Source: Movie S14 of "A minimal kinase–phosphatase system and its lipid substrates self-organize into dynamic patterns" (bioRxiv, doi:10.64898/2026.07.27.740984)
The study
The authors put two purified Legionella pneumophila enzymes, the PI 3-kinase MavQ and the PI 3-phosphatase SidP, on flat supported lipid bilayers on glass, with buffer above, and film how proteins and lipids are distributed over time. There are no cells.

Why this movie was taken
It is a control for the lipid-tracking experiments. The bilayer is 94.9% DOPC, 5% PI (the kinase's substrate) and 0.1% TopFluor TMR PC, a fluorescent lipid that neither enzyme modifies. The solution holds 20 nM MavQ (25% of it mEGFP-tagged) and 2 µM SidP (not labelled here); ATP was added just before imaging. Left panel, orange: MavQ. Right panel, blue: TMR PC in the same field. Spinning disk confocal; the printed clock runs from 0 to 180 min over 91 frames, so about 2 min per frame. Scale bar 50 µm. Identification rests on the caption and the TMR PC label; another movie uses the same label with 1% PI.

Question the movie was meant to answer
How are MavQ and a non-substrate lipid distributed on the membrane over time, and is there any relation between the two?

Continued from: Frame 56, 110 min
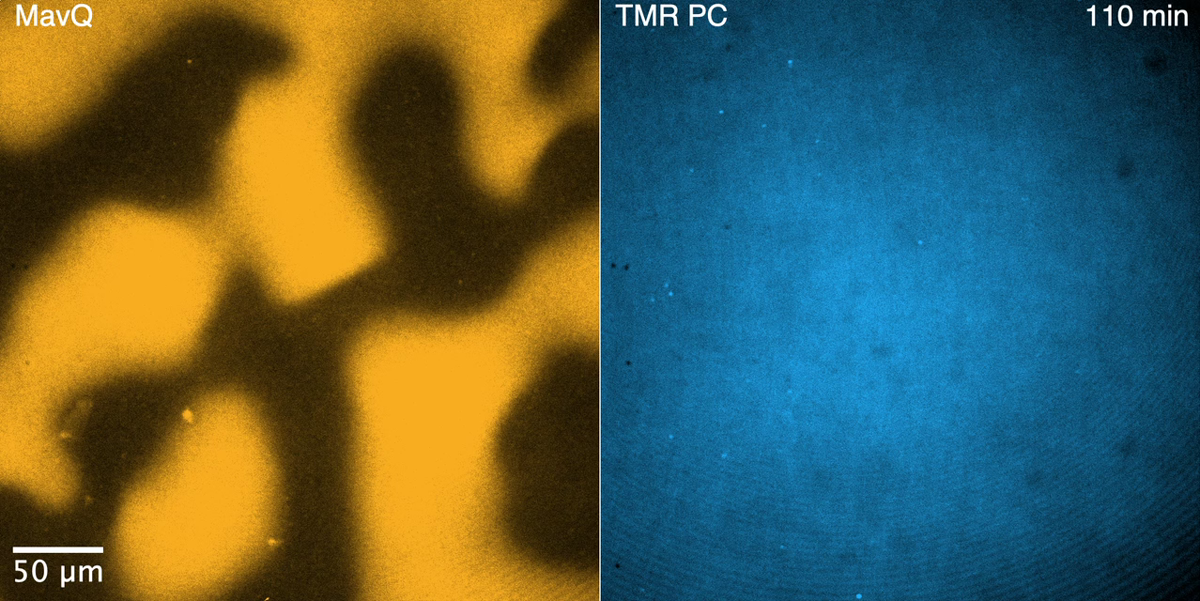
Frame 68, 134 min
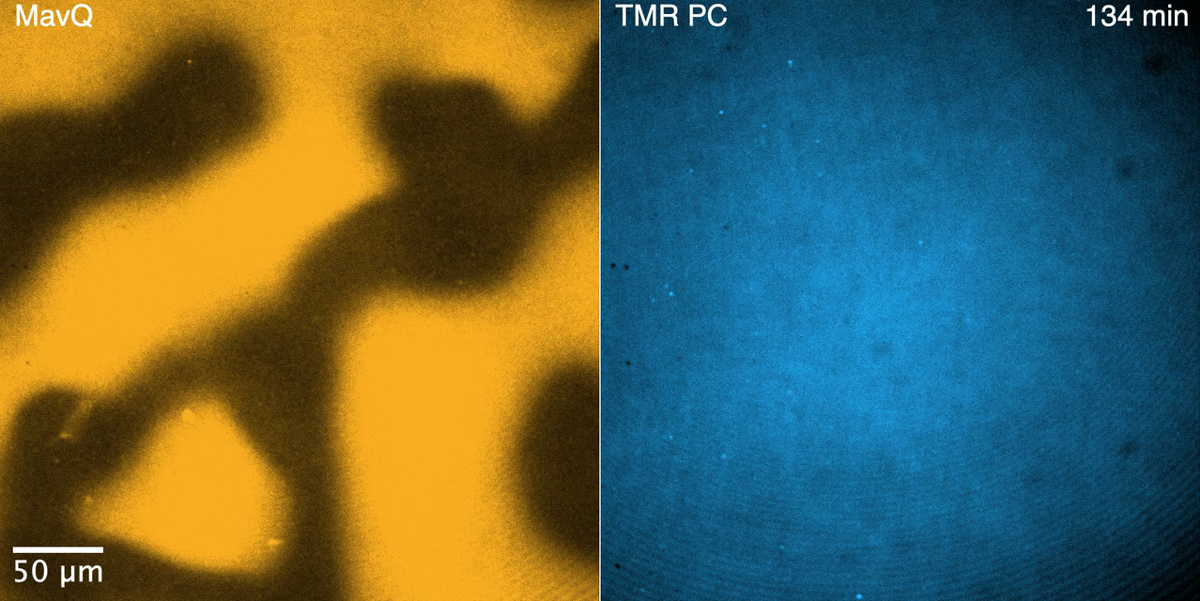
MavQ domains stay broad, but their boundaries are still active, with kinase-led joining in one place and shut-off in another. The hazy bridge at 110 min fills between the central and left domains by 118, making one diagonal band. PI3P arriving from both sides probably recruits kinase into recovered membrane.

Clearing does most at narrow projections. The MavQ tongue between two voids shifts sideways, diffuse flank leading and sharp flank trailing, while its tip retreats at roughly 3–4 µm/min until the voids merge by about 130. The diagonal band's sharp edge recedes only about 1 µm/min, and the lower block's left edge creeps out by roughly 7–12 µm in total. Fronts therefore remain unequal, not uniformly slow; a thin tongue probably holds too little PI3P and kinase to resist SidP.

Clearing also removes the left domain's foot and trims the lower island into a sharp-sided triangle without erasing it. TMR PC marks the diagonal band, block and island as areas about 5% dimmer than the voids after illumination correction, so weak lipid exclusion persists in these slow domains.

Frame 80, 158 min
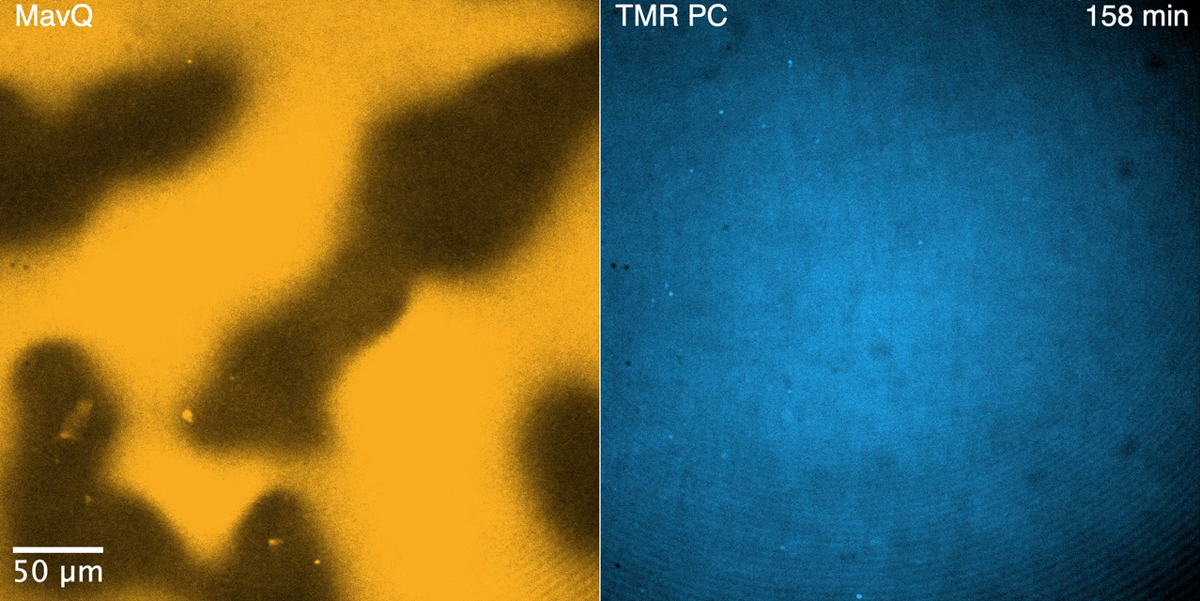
MavQ keeps rebuilding its domains slowly, with edges switching between growth and retreat. The triangular island trimmed by clearing is rescued from above: MavQ bridges its apex to the diagonal band by 142–146 min and the neck then thickens, while the island's right flank sharpens and is cut back. After 150 min clearing notches it from below, at roughly 3 µm/min on one side, leaving a pointed base. As this happens, its diffuse right end reaches the lower block, and a hazy bridge at 158 nearly seals the channel.

Across that channel the polarity reverses. The diagonal band's sharp flank turns diffuse and advances, while the lower block's facing corner sharpens and is cut back by about 20 µm. The channel therefore shifts sideways, probably because recovered PI lets kinase feedback win on one bank while SidP wins on the depleted other. Such activity shows that ATP has not limited cycling to a halt.

TMR PC remains about 4–5% lower on the MavQ banks than in the cleared areas after illumination correction, so weak depletion continues as the channel moves.

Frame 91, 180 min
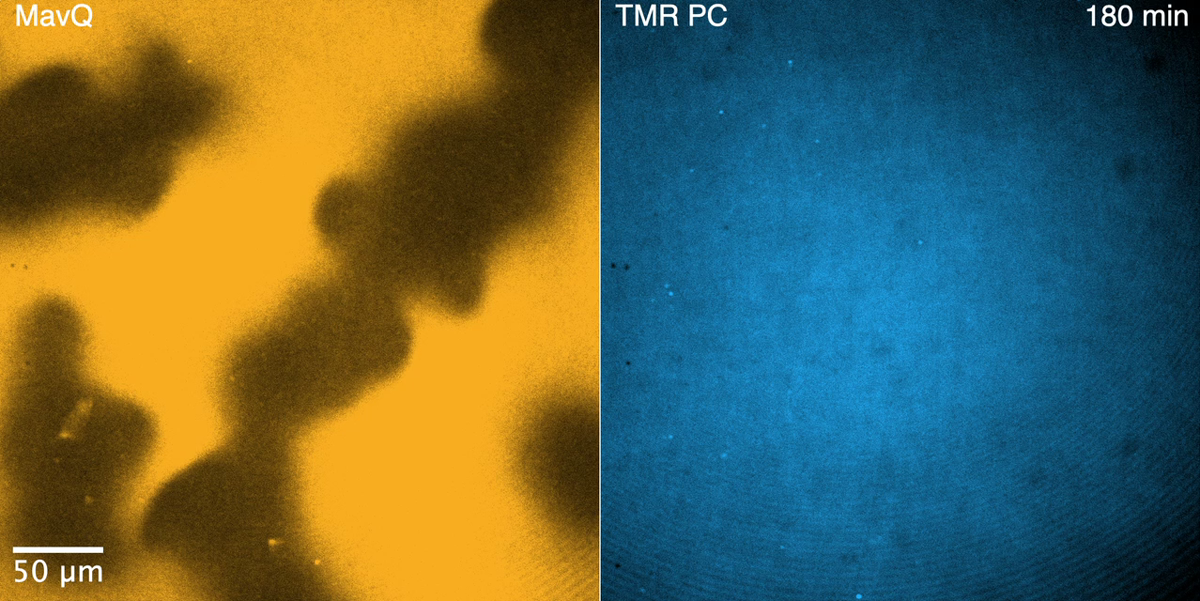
MavQ domains are still being remodelled at three hours, and shut-off now works largely through rounded, sharp-edged lobes. MavQ fills the hazy bridge by about 162 min, closing the channel, but it does not hold: a blunt clearing beneath it advances at roughly 4 µm/min and breaks through by 168, cutting the island off from the lower block. MavQ meanwhile fills the channel's old tip with a diffuse edge, and by 180 a hazy strip re-forms between the two lower voids.

Similar lobes scallop the lower block from about 168 min and, by 176–180, bite into the diagonal band on the other bank of the channel, while MavQ softly re-invades elsewhere. A stretch of edge that starts to lose PI3P probably tips further toward SidP, whereas recovered PI favours kinase advance nearby; neither lipid is visible. ATP is evidently not exhausted.

TMR PC responds as MavQ leaves: where the blunt clearing passes, its illumination-corrected signal rises by about 3–4%. Across the domains it stays about 4% lower under MavQ, so weak exclusion of this non-substrate lipid is local and reversible, though its mechanism is not shown.

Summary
MavQ and SidP run an ATP-driven lipid cycle: MavQ makes PI3P from PI and SidP reverses it. MavQ is probably recruited by its own product, with SidP and local PI depletion supplying delayed shut-off, but none of these is visible here.

MavQ begins nearly uniform and weak at 0 min. It gathers as a haze at 6 min and in patches by 8, which hollow into travelling bands by 12–24 min, moving typically 4–5 µm/min with a diffuse front and a sharp rear. Waves then re-enter cleared membrane, and a nested target-like set appears at 58 min, implying a repeat near 16 min. Between 54 and 76 min bands fuse, bridge and sever. Islands form by 86 min, and by 110 min MavQ occupies broad domains that no longer clear from within. Their boundaries keep switching between growth and retreat through 180 min, when rounded clearings bite into them, so cycling has not stopped. TMR PC is weakly depleted under MavQ from the first patches onward.

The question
MavQ forms waves, then networks, then broad domains, and TMR PC follows as a faint negative copy. By eye it looks smooth, because its centre-bright illumination is far stronger than the effect. Once that is divided out, TMR PC under MavQ is about 1% lower at 8–12 min, 2.5–3% at 16–24, 4% at 54–86 and roughly 5% near 134, still about 4% at 180. The clearest moments are 54–58 min, when bands and nested arcs appear as dark tracks, and 158–162 min, when lipid signal rises as MavQ clears.

The movie therefore answers the question: a lipid neither enzyme modifies is weakly and reversibly excluded from MavQ-dense membrane. Additive bleed-through would have the opposite sign. A companion movie with a different lipid and dye (ATTO 647N PE) shows a similar dip, as does TMR PC with 1% PI, whereas TMR PI with 1% PI gathers under MavQ. The percentages are of displayed signal, not calibrated lipid density. Early overall dimming precedes the pattern and is probably bleaching or focus.

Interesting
1. The exclusion keeps step with MavQ to within a frame, without a lipid rim piled up ahead of waves. Crowding by dense protein is a likely cause; drift along protein gradients or quenching remain possible. In MinDE, travelling protein waves likewise redistribute unrelated membrane-anchored molecules (PMC6158289). I am confident of the sign, not the mechanism. Test with inert membrane-bound proteins of graded density, lipid lifetime imaging and FRAP.

2. MavQ shifts from narrow waves to broad domains between about 76 and 110 min: typical edge speed falls from 4–5 µm/min at 24 min to about 2.5 at 76 and 1 by 100, while coverage rises from under 20% to about half. The balance may drift toward the kinase, through slow MavQ accumulation or SidP loss. The shift is clear, its cause unknown. Cleared membrane also brightens, but background haze could explain that. Test with ATP regeneration, SidP top-up and TIRF calibration.

3. One MavQ boundary can reverse polarity, a sharp retreating edge turning diffuse and advancing (98–110 and 142–158 min), and late clearing advances as rounded lobes (168–180 min). Local PI recovery may decide which enzyme wins, and sharp fronts may be unstable to bulging. I am fairly confident of the reversal, less of the lobes' cause, since defects could seed them. Test with labelled SidP and a PI3P probe, varying PI, and by mapping lobes against defects.

